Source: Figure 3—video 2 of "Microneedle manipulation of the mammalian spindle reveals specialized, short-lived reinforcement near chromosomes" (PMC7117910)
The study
The authors push a fine glass microneedle into living, dividing mammalian cells and pull on a kinetochore-fibre (k-fibre), the microtubule bundle linking a chromosome to a spindle pole, to test how k-fibres are held in the spindle.

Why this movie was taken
It is a "manipulate-and-hold" experiment. A metaphase PtK2 cell (rat kangaroo kidney epithelium, no depletion or drug) stably expresses GFP-α-tubulin, so microtubules appear grey; chromosomes are not labelled. The white circle marks the microneedle, whose tip carries a fluorescent dye (Alexa-647). From 00:00 the needle pulls an outer k-fibre sideways, roughly perpendicular to the pole-to-pole axis and away from the spindle, over about 60 s; it is then kept in place for about 30 s (label "hold"). Single panel, spinning-disk confocal, maximum projection. The clock is min:sec, negative before the pull; about one frame per 10 s before and per 7 s during manipulation, so playback speed is uneven. Scale bar 5 µm.

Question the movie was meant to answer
What shape does the pulled k-fibre take along its length, and does that shape change or stay the same while the needle is held still?

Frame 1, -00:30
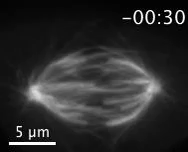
The metaphase spindle is holding chromosomes at the cell's equator by balancing pulls from two poles, and it is still undisturbed, with no needle marked yet. GFP-α-tubulin shows microtubules converging on two bright poles about 12 µm apart, with faint astral microtubules fanning outward. Thick k-fibres run inward from each pole and many end near the midzone, leaving dim gaps where the unlabelled sister chromosomes and their kinetochores probably sit. Thinner microtubules cross some of these gaps, and along the outer edge they continue between opposing k-fibres, as expected of non-kinetochore or bridging microtubules.

In other work, motors and crosslinkers such as dynein and NuMA gather k-fibre ends at poles, while PRC1 crosslinks antiparallel bridging microtubules near the chromosomes. K-fibre tubulin also turns over and fluxes poleward, so this steady outline is maintained by moving parts.

The outer k-fibres already bow smoothly outward, which suggests they bear compressive load or bending moments even at rest. This is the baseline for the pull. A k-fibre free to pivot at its ends should bend differently from one anchored along its length, so its curvature under the needle can reveal where neighbouring microtubules restrain it.

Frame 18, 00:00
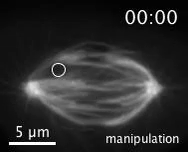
The spindle yields locally as the needle settles beside an outer k-fibre, while its two-pole architecture stays intact. A tubulin-poor pocket opened by -00:20 between that k-fibre and its inner neighbours, near one pole, and the needle is marked in this pocket at 00:00. Probably the tip was already pushing microtubules aside before the labelled pull, so -00:30 is the better resting reference.

The k-fibre's pole-side stretch fades as the pocket opens, is faintest at -00:10, and at 00:00 is only starting to return as a thin trace that reaches the pole. Its chromosome-side portion remains bright throughout. Displacement in depth or fewer microtubules there could explain the dimming, so it does not show detachment.

The nearby pole has shifted about half a micrometre toward the needle's side, rotating the spindle axis by 2–3°, while the poles stay about 12.4 µm apart. That fits load passing through k-fibres and crosslinks into the pole, though drift of the whole spindle may contribute. No sharp bend is visible yet.

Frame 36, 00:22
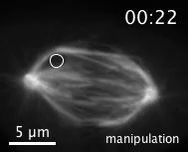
The pulled k-fibre is bending around the needle while staying connected to its pole, and the spindle turns with it. Its pole-side stretch reappears by 00:08 and is clear by 00:22. This weakens the idea of lasting microtubule loss there and favours movement into focus, although added tubulin or bundling is possible. The fibre now climbs steeply from the pole, curves most tightly at the needle, then runs nearly straight toward the chromosomes.

That chromosome-side stretch stays roughly parallel to the pole-to-pole axis even as the axis tilts about 7°, as local crosslinking to neighbouring microtubules would predict. Tension continuing through the sister k-fibre could also straighten it, so anchorage is not yet proven.

The needle moves about 1 µm. The near pole follows by about 0.9 µm and the far pole swings about 0.65 µm the opposite way, progressively, while their separation stays near 12.4 µm. The spindle thus takes up part of the load by turning as a connected unit, leaving less of the displacement to bend the fibre.

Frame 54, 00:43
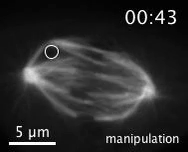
The spindle transmits the pull into its pole while the outer k-fibre bends more sharply. The needle barely advances until 00:36, and the axis eases back by about 1° as the far pole drifts back, so turning largely stops when the pull pauses. The needle then moves roughly 0.9 µm by 00:43. In that step the near pole follows by about 0.6 µm and the far pole by only 0.2 µm, tilting the axis to about 8° with pole separation still near 12.4 µm. The fibre's connection to the pole therefore still carries load.

Between pole and needle the k-fibre becomes steeper and fainter, and it swings about 10° away from the spindle axis while the needle stays about 3.2 µm from the pole. The pole thus appears to let the fibre hinge; the dimming could be movement in depth. The chromosome-side stretch slopes about 6–7° more steeply than the axis, so its parallel alignment is not rigid.

A thinner inner strand beyond the needle already flattens by about 15° toward the chromosomes, curving opposite to the needle bend. This could be an early sign of local anchorage, or a bridging neighbour. Inner microtubules from the same pole also splay toward the needle's side, which suggests coupling, although direct displacement could contribute.

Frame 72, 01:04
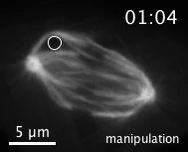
The spindle takes up most of this part of the pull by turning, while the k-fibre hinges further at its pole. The needle advances about 1 µm in even steps. The near pole moves about 1.2 µm with it and the far pole about 0.3 µm the opposite way, tilting the axis from about 8° to 15°. Pole separation stays near 12.3 µm, and the needle's offset from the axis stays about 2.7 µm.

Turning is therefore probably easier than pushing the fibre further out or breaking its links, with astral microtubules and cytoplasm offering only modest resistance. The opposite outer k-fibre turns by a similar angle, supporting load sharing across the spindle. The pole-side stretch is the exception: it keeps its direction as the axis turns, so its angle to the axis opens by about 8° at the pole. In other PtK2 spindles k-fibres likewise pivot around poles but not near kinetochores (PMC9642996).

That stretch is slightly brighter and gently bowed, arguing against microtubule loss there. Curvature remains greatest around the needle, while the thick chromosome-side stretch is flatter and largely turns with the axis, and the inner strand still bends the other way. That would suit anchorage near the chromosomes, but sister-fibre tension remains possible.

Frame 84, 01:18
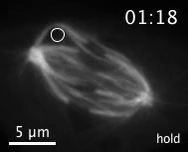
The spindle is still turning as the hold begins, while the k-fibre opens its angle at the pole and bends more on its chromosome side. The needle moves about 0.9 µm, nearly half of it after 01:11, so 01:18 is best treated as the hold's starting shape. The near pole keeps pace and the far pole moves about 0.45 µm, partly inward, tilting the axis to about 21°. Pole separation shortens slightly to about 12 µm and the far pole dims, so the spindle may also be tipping in depth.

The pole-side stretch keeps its direction while the axis turns under it, and now stands about 100° from the axis, compared with about 66° at rest. Beyond the tight bend at the needle, the k-fibre descends about 13–15° more steeply than the axis, roughly twice the earlier offset. The inner strand descends about 20° more steeply, then flattens to within about 5° of the axis near the chromosomes. If it belongs to the k-fibre, this favours local anchorage, since sister-fibre tension alone would tend to straighten it; a bridging neighbour could look similar.

The near pole elongates toward the opposite outer k-fibre, probably because its crosslinked microtubule ends are being sheared without losing focus. The pole-side stretch dims but stays attached.

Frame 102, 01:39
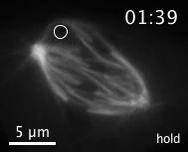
The spindle holds the reversed bend near the chromosomes through the hold, as expected if crosslinks resist pivoting for longer than the pull itself. The needle stays still through 01:32, yet the axis appears to creep by about 2–3°. The near pole moves only about 0.2 µm in that time; most of the change comes from the far pole, which shifts inward and dims. Slow relaxation of stored load is possible, but tipping in depth or ordinary pole movement could give the same creep. The needle then slips about 0.4 µm by 01:39, taking the near pole with it and tilting the axis to about 25°, so the last frame is not a pure hold.

The inner strand descends roughly 20° more steeply than the axis, then flattens until its far end runs within about 5° of the axis, and this bend is slightly stronger at 01:39 than at 01:18. Its persistence makes a passing deformation unlikely and favours local anchorage. However, the strand continues past the k-fibre's apparent blunt end, so it may be a bridging bundle bent with the fibre.

The pole-side stretch fades progressively to a faint trace. Neighbouring microtubules blur, the far pole loses about a quarter of its brightness while the near pole does not, and the poles now appear about 11.7 µm apart. This favours movement in depth, but local microtubule loss or weakening remains possible.

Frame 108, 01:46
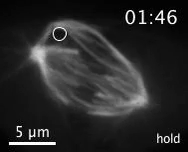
The pulled k-fibre keeps its pole attachment late in the hold, and bundles that had faded return. Its pole-side stretch is again distinct, running from the pole up and around the needle. This recovery within 7 s argues against the microtubule loss I left open at 01:39. The far pole brightens too, and a neighbouring k-fibre from the near pole sharpens down to a blunt end that is probably its kinetochore attachment, while some inner microtubules soften, so a shift in depth best explains all of these.

A strong outer bundle now arcs from the needle across the chromosome region to the far pole. It curves one way throughout, with no reversed bend. If it is the pulled k-fibre joined with its sister and bridging microtubules, the shape seen earlier is not preserved along it; if it is a neighbour from another depth, it says little about the pulled fibre.

The needle retreats about 0.2 µm and the near pole drops back with it by a similar distance, turning the axis back about 1°. The spindle therefore still follows the needle, with no sign of rupture. The inner strand still descends nearly 20° more steeply than the axis, then flattens to nearly parallel with it, although this reversed bend is gentler. Slight unloading or crosslink relaxation could soften it, but the focus change prevents choosing. Its survival still favours anchorage near the chromosomes, if the strand belongs to the k-fibre.

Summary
The metaphase spindle holds chromosomes between two focused poles, with k-fibres crosslinked to each other and to thinner microtubules, so a local pull spreads through the structure. At -00:30 the outer k-fibres bow smoothly between poles about 12 µm apart. From 00:00 to 00:22 the needle bends one outer k-fibre, which stays attached to its pole, and the spindle turns by about 7°. Turning stops while the needle pauses, and the bend sharpens by 00:43; by 01:04 turning takes up most of the pull. Throughout, the needle stays about 3.2 µm from the near pole and the pole-side stretch hinges there, opening from about 66° to 100° from the spindle axis by 01:18. By then the axis has tilted about 21°, and a strand beyond the needle curves in the opposite sense, as local anchorage near the chromosomes would predict. During the hold, the axis reaches about 25° at 01:39, then eases back slightly by 01:46. The k-fibre never visibly detaches. Its pole-side fading and recovery, and the dimming of the far pole, mostly reflect depth. The spindle therefore survives the load through local bending, pivoting at the pole and whole-body rotation.

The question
Partly answered. The pulled k-fibre curves most strongly around the needle (00:22 to 01:46), with a flatter stretch toward its pole that pivots about the pole. On the chromosome side an inner strand descends steeply, then flattens, giving a reversed bend. It is already visible by 00:43 (about 15° of turn), and from 01:18 its far end lies within about 5° of the spindle axis. This shape persists through the hold (turn about 15° at 01:18, 22° at 01:39, 14° at 01:46), as lasting local anchorage would predict. In other PtK2 cells, k-fibres pivot at poles but are restrained near kinetochores, with PRC1 contributing (PMC9642996). Three limits remain: the needle shifts slightly after 01:32, focus changes, and the strand may be a bridging neighbour. At 01:46 an outer bundle arcs smoothly toward the far pole without reversal, so strand identity matters. One cell cannot identify the crosslinker.

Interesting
1. The spindle turns about 25°, the pulled pole moving about 4 µm and the other under 2 µm. Astral anchorage probably resists rotation weakly, or unequally at the two poles. Confidence is high for rotation, low for cause. Test: calibrated needle force with astral microtubules or cortical dynein perturbed.

2. Between 01:18 and 01:32 the needle is still, yet tilt appears to creep by about 2–3° and pole separation shortens; by 01:39 it is about 11.7 µm, from 12.4 µm at the pull's start. The far pole does most of the moving and dims as it does so, so tipping in depth, real shortening and relaxation of load cannot be separated. Confidence in relaxation is low. Test: longer holds and unmanipulated controls imaged in three dimensions, with PRC1 or NuMA depleted.

3. The pulled pole elongates at 01:18 yet looks more compact at 01:46, while a neighbouring k-fibre from it lies about 20° off the axis, splayed toward the needle. The pole may be a deformable crosslinked body that lets k-fibres pivot while passing load between them; focus or direct displacement could mimic this. Confidence is low. Test: three-dimensional imaging with pole and kinetochore markers, after partial NuMA or dynein inhibition.

